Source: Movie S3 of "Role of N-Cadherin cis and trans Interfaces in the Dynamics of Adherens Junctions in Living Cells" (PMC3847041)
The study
The authors mutate the binding interfaces of the adhesion molecule N-cadherin and examine, in living cells, what each interface does in cell-cell junctions, in 2D and 3D culture. The cells here are L cells (mouse fibroblasts without cadherins of their own) stably expressing N-cadherin fused to the fluorescent protein Venus.

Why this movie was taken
It is the 3D culture assay. About 2000 cells were put in each non-adhesive U-bottom well, spun to the centre and filmed at 37°C and 5% CO2 with a 5x objective. Four labelled panels: WT (top left), W2A (top right; targets the strand-swapped trans dimer), R14E (bottom left; targets the X-dimer, a proposed trans-binding intermediate), V81D/V174D (bottom right; targets the cis interface, between molecules on the same cell). Transmitted light only, so Venus is not shown. Images were taken every 5 min for 48 h; the printed clock runs from 00:00 to 48:00 (h:min). No scale bar is visible in the frames supplied.

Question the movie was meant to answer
How does the arrangement of the cells in the well change over 48 h, and does it differ between the four cell lines?

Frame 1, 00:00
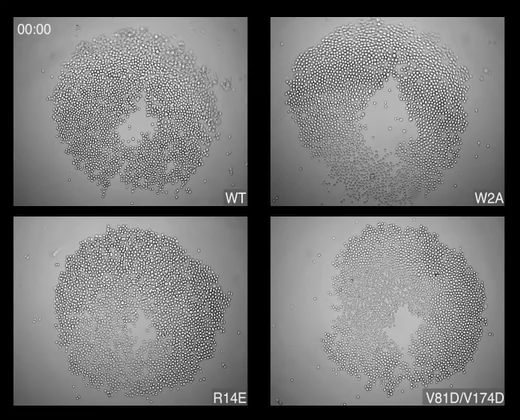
Each well holds about 2000 mouse L fibroblasts whose only classical cadherin is the introduced N-cadherin-Venus, and because the plastic is non-adhesive, they have little to hold except one another. From other work, N-cadherins on facing cells pair in calcium, probably through a transient X-dimer that matures into a strand-swapped dimer in which each molecule docks its Trp2 into its partner. Cis contacts between neighbours on the same membrane help cluster these pairs, while catenins link the tails to actin, so that cortical contraction can pull contacts wider and compact a loose group into a spheroid. The mutants test which of these interfaces that process needs: W2A the strand swap, R14E the X-dimer, V81D/V174D the cis contact.

At time zero adhesion has built no tissue in any line. The cells are rounded and individually outlined, lying side by side in a loose, roughly one-cell-thick disc with ragged edges and scattered single cells outside. Their closeness reflects spinning and settling, not proven adhesion. The central gaps, largest in W2A, and the sparser W2A sector probably record uneven seeding; duller patches may partly be focus on the curved bottom. These starting differences should not be read as mutant effects.

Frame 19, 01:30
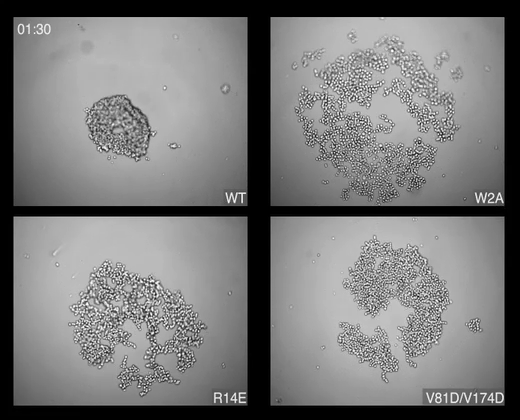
Wild-type N-cadherin has turned the loose disc into one coherent tissue. The WT sheet was already drawing inward by 15 minutes and now spans about two-fifths of its starting width, or a sixth of its area. It has largely closed its central hole, and its dark, smoother rim suggests cells stacking or folding into several layers. Probably strand-swapped contacts, coupled through catenins to contractile actin, carry tension across the whole sheet; gravity alone would not favour WT so strongly.

The mutants gather more slowly and less evenly. R14E cells clump by 15 minutes, opening holes that leave a network of strands, so losing the X-dimer has not prevented early cohesion. V81D/V174D stays a loose sheet until about 30 minutes, then tightens into dense lobes; the last strand tying one lobe to its neighbour snaps at about 01:25. Both outlines now cover about half their starting area, so pull does cross many cells. W2A shrinks least, keeping about 70% and breaking into patches, perhaps held by X-dimers or cadherin-independent contacts. Uneven seeding may have influenced where the gaps opened.

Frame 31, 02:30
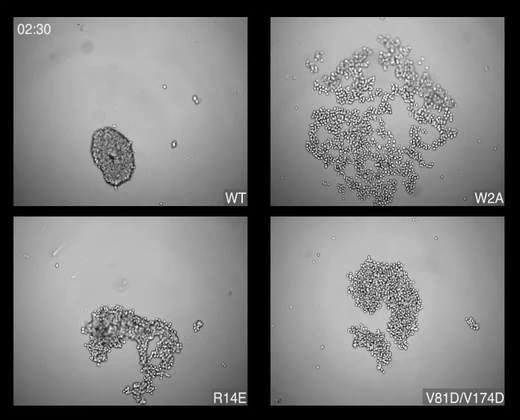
Wild-type tissue is passing from rapid gathering into slower compaction. It narrows most in the first 20 minutes, draws loose edge cells into a smoother outline, then moves down the well as one body, so its contacts hold it together under load. Cortical contraction and contact widening probably drive the tightening.

R14E and V81D/V174D keep pulling across many cell widths and roughly halve their area again, so they look delayed rather than unable to gather. R14E cells pile into a dark, thick mass at one end by about 02:10, while the rest draws into an arch with thin bridges. A small clump stays behind as one arm retracts, suggesting that tension locally exceeded adhesion. V81D/V174D shrinks more evenly, bringing its two lobes closer, though individual cells remain distinct.

W2A cells mostly rearrange into chains and loops, with little overall shrinkage. Their contacts apparently permit local clustering but not tissue-wide contraction, consistent with the strand swap being needed for load-bearing adhesion.

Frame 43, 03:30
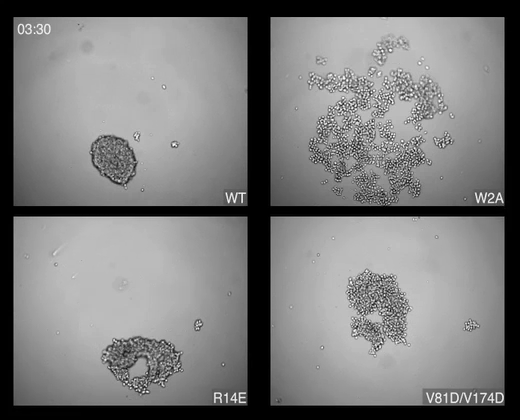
The R14E and V81D/V174D tissues are now joining their separated parts, so both mutants can still form new tissue-scale contacts. R14E reels in its trailing cells and closes the small window in one arm. The arch's free ends then meet by about 03:15, making a thick ring around a cell-free gap. Contraction along the arch probably bends it shut, with the curved well helping. In V81D/V174D the detached lobe already lies against one flank of the main tissue by about 02:55, but a seam persists there, as if contact were slow to become a firm junction. Only in the last five minutes does it reach the facing lobe, enclosing a smaller gap; its cells remain individually outlined, so contact widening probably still lags.

Wild-type tissue changes little: its central pit fills and the oval rounds slightly, as expected if most gathering is over and cells are mainly enlarging existing contacts. A stray clump touches it at 03:15 and drifts off again, so even wild-type contacts do not always hold at first touch.

W2A cells keep trading neighbours. Some patches merge and thicken while others break away, and the overall spread barely shrinks. Cells therefore stick, but contacts probably yield before tension can spread.

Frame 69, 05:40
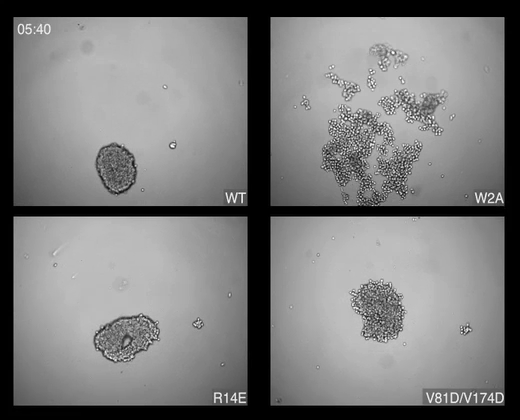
W2A cells are now gathering into fewer, thicker patches: a large mass takes in its neighbours, and the area they cover visibly shrinks. This qualifies my view that their contacts yield before tension can spread; some pull now crosses many cells. It still does not unite the tissue. One chain separates from the main mass, and the link to another patch, remade only at about 05:15, breaks again by 05:25. Weak X-dimer or cadherin-independent contacts could explain both the merging and the breaking.

R14E tissue steadily narrows its central gap to a slit while drawing protruding edge cells into a smoother, darker rim, probably by contracting around the ring and widening contacts. V81D/V174D cells seal their gap faster, by about 04:25, then slowly round up, leaving a side notch. Their beaded edge suggests that cis contacts help compaction more than joining.

Wild-type tissue takes hold of a neighbouring clump at about 03:40 and flattens it into its edge over the next hour, so it can still form new contacts, but otherwise only smooths slightly.

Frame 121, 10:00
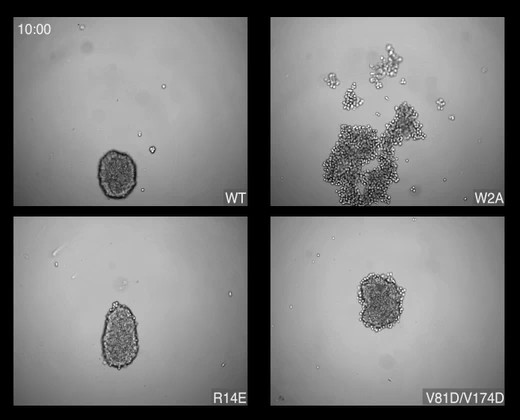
W2A cells are now building a nearly continuous tissue, though by repeated joining and breaking. A chain bridges the main mass to its upper neighbour by about 06:30, thins under stretch, and has parted by 08:15. The neighbour keeps its hold on the lower patch, and the resulting arms then draw together, so that it meets the main mass again by 10:00 around one remaining hole and a narrow slit. So loss of the strand swap looks more like a severe delay with fragile contacts than a block on uniting, as I implied earlier. Cells remain round and outlined, so contacts are probably not widening much.

R14E tissue seals its slit by about 07:50 and captures a stray clump, then swings round as one body with the clump still attached. V81D/V174D also catches a clump by 07:05 and slowly flattens it into its edge. Its core darkens, but round cells still fringe it and the notch persists, perhaps because edge cells adhere too weakly to be drawn in.

Wild-type tissue compacts slightly further, its rim darker and smoother.

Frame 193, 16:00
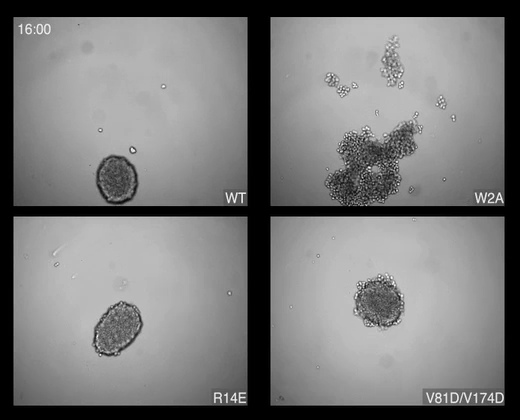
W2A cells are piling into a thicker tissue, but their contacts still give way as they pull. The gap in the main mass nearly closes by about 12:00, then reopens by 13:00 as the flanks darken, which suggests that cells heaped into multilayers there were drawn from the weakly held middle. The gap shrinks again by 16:00. The bridge to the upper patch holds and broadens, so some contacts now survive sustained load. One outlying clump shows both outcomes: it pulls in two at about 14:05, and the freed part, probably sliding down the curved well, lands on the main mass by 14:10 and merges into its edge. The other outlying clumps remain separate.

V81D/V174D tissue erases its notch by about 12:00 and becomes nearly round, yet single round cells still fringe it. Weak edge adhesion therefore probably did not keep the notch open, as I suggested earlier. The core behaves cohesively, while the fringe may be poorly integrated, dividing or dying cells.

R14E tissue smooths in its clump, keeps turning as one body and shortens toward a broader oval, as surface contraction would produce. Wild-type tissue only rounds slightly.

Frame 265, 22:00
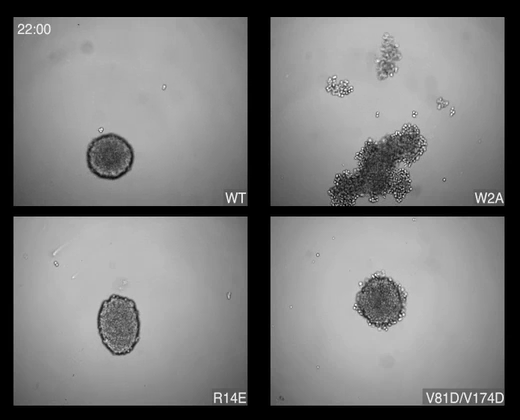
W2A cells now hold their main mass together under tension. The gap that kept reopening seals by about 17:00 and stays shut, while the centre darkens and narrows as cells pile into layers. Slow accumulation of weak contacts could explain this, with piling also giving each cell more neighbours. The lobes still consist of round, outlined cells and a deep side cleft remains, so tension probably does not yet round the whole tissue. Two outlying clumps join by about 22:00 without reaching it.

Wild-type tissue appears to take in a small clump between 17:00 and 18:00 while moving up the well as one body. Its outline becomes circular, turns oval at 21:00, then circular again. Tumbling of a slightly flattened spheroid would explain this, so some rounding I credited to contraction may be viewing angle.

R14E tissue turns upright but stays oval. V81D/V174D keeps its fringe. Several isolated cells become doublets or elongate, suggesting division.

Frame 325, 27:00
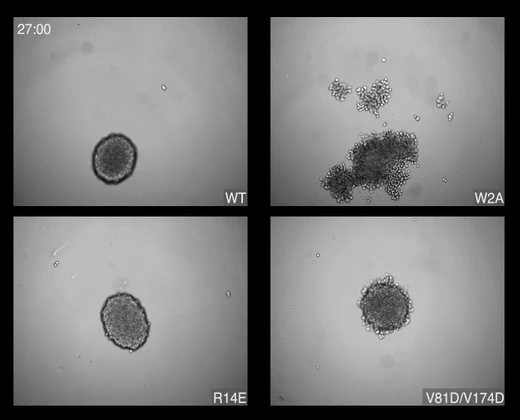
W2A cells are now rounding their tissue region by region. The right-hand arm shortens and the deep cleft beside it mostly fills by about 23:40, while the core darkens and broadens as cells pile up. The lower-left lobe meanwhile draws into its own dense ball, leaving a narrower waist at the main mass. Each region probably pulls on itself more effectively than on its neighbour, so whole-tissue rounding still lags. The lower-right lobe stays loose, and single cells now lie just below it, possibly shed. Contacts remain fragile farther out: the upper clump drifts down, leaves a cell behind, holds its neighbour through a narrow bridge from about 25:30, and has parted from it by 26:25.

Wild-type tissue alternates between circular and oval without net shrinkage, supporting tumbling. The tiny clump beside it touches the spheroid at about 25:40 and is no longer visible ten minutes later, probably incorporated, though it could be hidden by the spheroid. R14E swings as a rigid oval, and V81D/V174D keeps its fringe; neither visibly compacts further.

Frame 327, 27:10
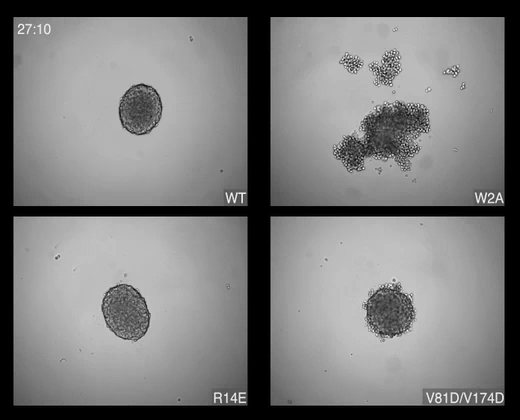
None of the four tissues reorganises visibly in these ten minutes. Isolated cells shift by nearly the same distance and direction as the aggregates in each well, so the jump is a move of the plate, with refocusing, rather than migration. The sharper view does change one reading: wild-type's broad dark rim thins to a narrow edge with cell contours, so I overread that rim as stacking and compaction, since much of it was defocus.

Wild-type tissue goes from oval to circular and back to oval within these ten minutes. That is too fast for cells to exchange neighbours and reverse, so it supports a cohesive, slightly flattened body tumbling.

R14E tissue keeps a smooth oval edge, while V81D/V174D keeps round fringe cells in the new focus, so that fringe is real. W2A keeps its waist, loose lobe and separate clumps. The small, irregular bodies below it look partly like debris, so dying cells may explain them better than shedding of live ones.

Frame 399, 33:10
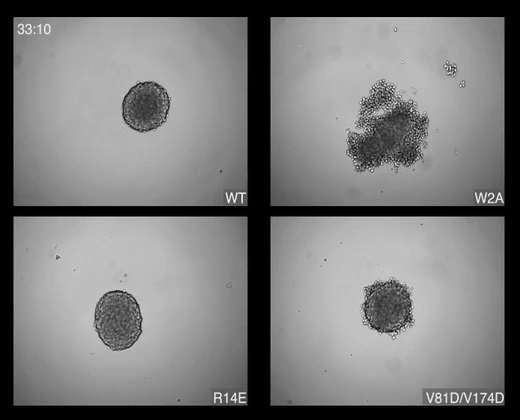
W2A cells are now capturing their largest outlying clumps, but only after a first hold fails. The two upper clumps join at about 27:55, and within the same five minutes the lower one reaches the main mass. No bridge spans the space beforehand, so sliding down the curved well probably brings them in. A thin strand first links them; the contact then broadens, yet opens again by about 29:50. At 30:10 the joined pair folds down against the mass and stays there, its free arm closing toward the flank to leave a narrow gap by 33:10. This second attachment lasts hours, unlike the first and unlike the clumps' own hold of under an hour near 26:00, perhaps because many weak contacts now share the load.

The waist beside the lower-left lobe broadens until dense tissue runs through it, and the loose lower-right lobe is drawn in. The separate regional pulling I described is therefore giving way to whole-tissue compaction, although surface cells stay round and the far clump remains isolated.

Wild-type and R14E spheroids turn without shrinking; their outlines instead grow by about 5-8%, probably because cells divide or enlarge, though turning may contribute. V81D/V174D keeps its uneven fringe, so six more hours have not integrated those cells.

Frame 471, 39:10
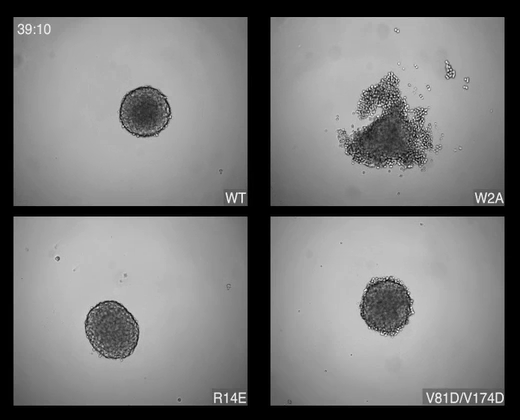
W2A cells are now splitting into a tight core and a fraying edge. The core grows darker and settles into a compact triangle, while the narrow gap beside the captured arm reopens from about 35:10 into a wide notch. The arm keeps hold through its neck, but the opposite flank loosens from about 36:10 into ragged lobes, and single cells and pairs lie scattered around it by 39:10. "Whole-tissue compaction" was therefore too strong: the core probably pulls in faster than the edge contacts can bear, and cells with few neighbours peel away. Dividing or dying cells rounding up could add to this, as could the arm tilting on the curved well.

V81D/V174D cells show a thinner, more even fringe around a slightly broader core, perhaps late integration, though turning could hide loose patches. That tempers my claim that the fringe stays unintegrated.

Wild-type and R14E spheroids stay cohesive and keep enlarging, each outline gaining about 7-8% in six hours. Wild type widens along both axes, which turning alone would not do, so cell division or cell growth is the likelier cause. R14E tilts, slides down its well and widens mainly across its short axis, becoming rounder.

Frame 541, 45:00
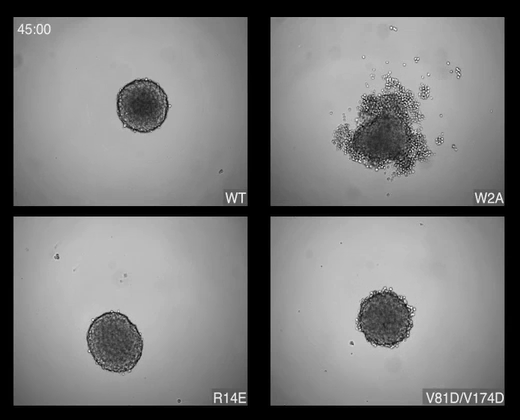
W2A cells are closing their tissue in one place while losing its edge in another. The arm shortens and thickens against the core from about 42:00, and the notch between them seals in the last hour, so cells are probably still piling inward, helped by slumping down the curved well. Meanwhile the left flank stays loose, a lower-right lobe bulges out from about 42:00, and small clumps lie free. The outlying clump gathers nearby cells by about 42:00. Most of it then breaks away in the last fifteen minutes and slides toward the mass, leaving only a few cells behind by 45:00. Weak contacts thus let cells join but not stay joined reliably.

V81D/V174D cells again show a fringe of round, outlined cells, so the thinner fringe at 39:10 was probably viewing angle rather than late integration. A few round cells also dot the wild-type and R14E surfaces, perhaps dividing or dying. All three bodies remain cohesive, and their outlines grow by about 5-7%, so proliferation or cell growth now probably changes their size more than compaction does.

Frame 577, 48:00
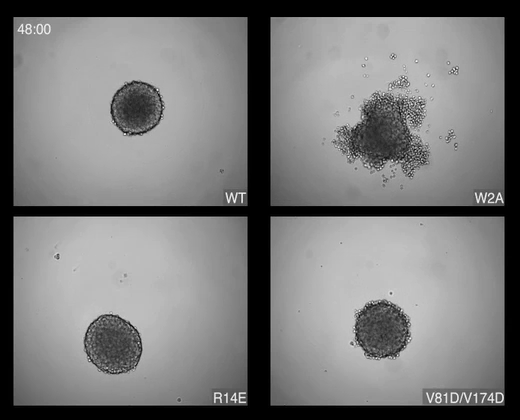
W2A cells still make and lose contacts at 48 h, and the movie ends with a dense core inside a tissue that never becomes a spheroid. The clump that slid down reaches the mass by about 45:15 and becomes part of a flap on its right flank, while the upper tip draws out on a stalk and detaches by about 46:30. The flap then hangs clear of the lower-right lobe across a widening cleft, although the notch sealed at 45:00 on the other side stays shut. Single cells collect below the mass from about 46:30, while outlying cells gather into small clusters. Without the strand swap, contacts probably hold where each cell has many neighbours but fail at the edge; cell death or division could add to the fraying.

Wild-type and R14E remain cohesive. V81D/V174D slides down its well by about 46:30, leaving one small dark body behind, perhaps a dead cell, and keeps its beaded fringe.

In this assay, losing the X-dimer or cis contacts delays gathering or roughens the edge, whereas losing the strand swap prevents stable compaction, with uneven seeding and single wells limiting that comparison.

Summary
The introduced N-cadherin lets these fibroblasts hold one another. Contacts probably couple to contractile actin, so tension can turn a loose disc into a spheroid. Wild-type cells gathered into one body by 01:30, compacted by 02:30, then mainly rounded, tumbled and took up small clumps.

R14E cells opened into a network, drew into an arch that closed into a ring at about 03:15, and sealed it by about 07:50. The oval then rounded slowly, its length-to-width ratio falling from about 1.7 at 10:00 to 1.3 by 27:10 and 1.1 at 48:00. V81D/V174D cells contracted as lobes that met near 03:30, closed their gap by about 04:25 and lost their side notch by about 12:00, but kept a fringe of rounded cells. All three bodies enlarged late, their outlines gaining about 20-25% after 28:00, probably by cell division or growth.

W2A cells broke into patches, then repeatedly joined and parted. Their main gap closed by about 17:00. Two large clumps touched the mass at 27:55, came off by about 29:50 and held from 30:10. From about 36:10 the edge frayed around a dense core. They stick, but apparently cannot hold the whole tissue together under load.

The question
All four lines start as loose discs (00:00) and gather, but differently. By 03:30 wild type is a compact oval, R14E a ring, V81D/V174D joined lobes and W2A scattered patches. By 22:00 the first three are cohesive bodies, R14E oval and V81D/V174D fringed, while W2A is lobed with separate clumps. At 48:00 three are near-spheroids and W2A is still irregular and shedding.

The movie clearly answers how arrangement changes and shows a strong W2A difference in these wells; the paper's light-sheet movie (Movie S4) likewise shows an irregular W2A mass beside three rounder bodies. It only partly answers for R14E and V81D/V174D: their delay and fringe are subtler, and there is one well per line, with uneven seeding. It does not show molecular mechanism.

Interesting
1. W2A cells build a dense core (22:00-48:00) despite the targeted strand swap. Residual X-dimer adhesion, other adhesion molecules or simple piling could explain it; purified W2A E-cadherin still forms X-dimers (PMC9491697). I am confident of the core, unsure of its cause. Test calcium chelation, cadherin-free L cells and a W2A/R14E double mutant, then shake the aggregates.

2. V81D/V174D cells keep a rounded fringe (22:00, 33:10, 48:00). Cis contacts may help surface cells spread on neighbours, or low expressers, dividing or dying cells may collect outside. The fringe is convincing, its cause is not. Image Venus and death and division markers, and mix the line with labelled wild-type cells.

3. R14E cells clump within 15 minutes, yet their tissue takes most of 48 h to round. In E-cadherin, X-dimer mutations prevent adhesion in cell models (PMC9491697), so N-cadherin here seems less dependent on that intermediate. Slow neighbour exchange could delay rounding, but the ring it formed from, tumbling and growth also shape the outline. I am confident of the gathering and slow rounding, not of the cause. Use 3D light-sheet tracking, measure how fast paired spheroids of each line fuse and round, and repeat with division blocked.

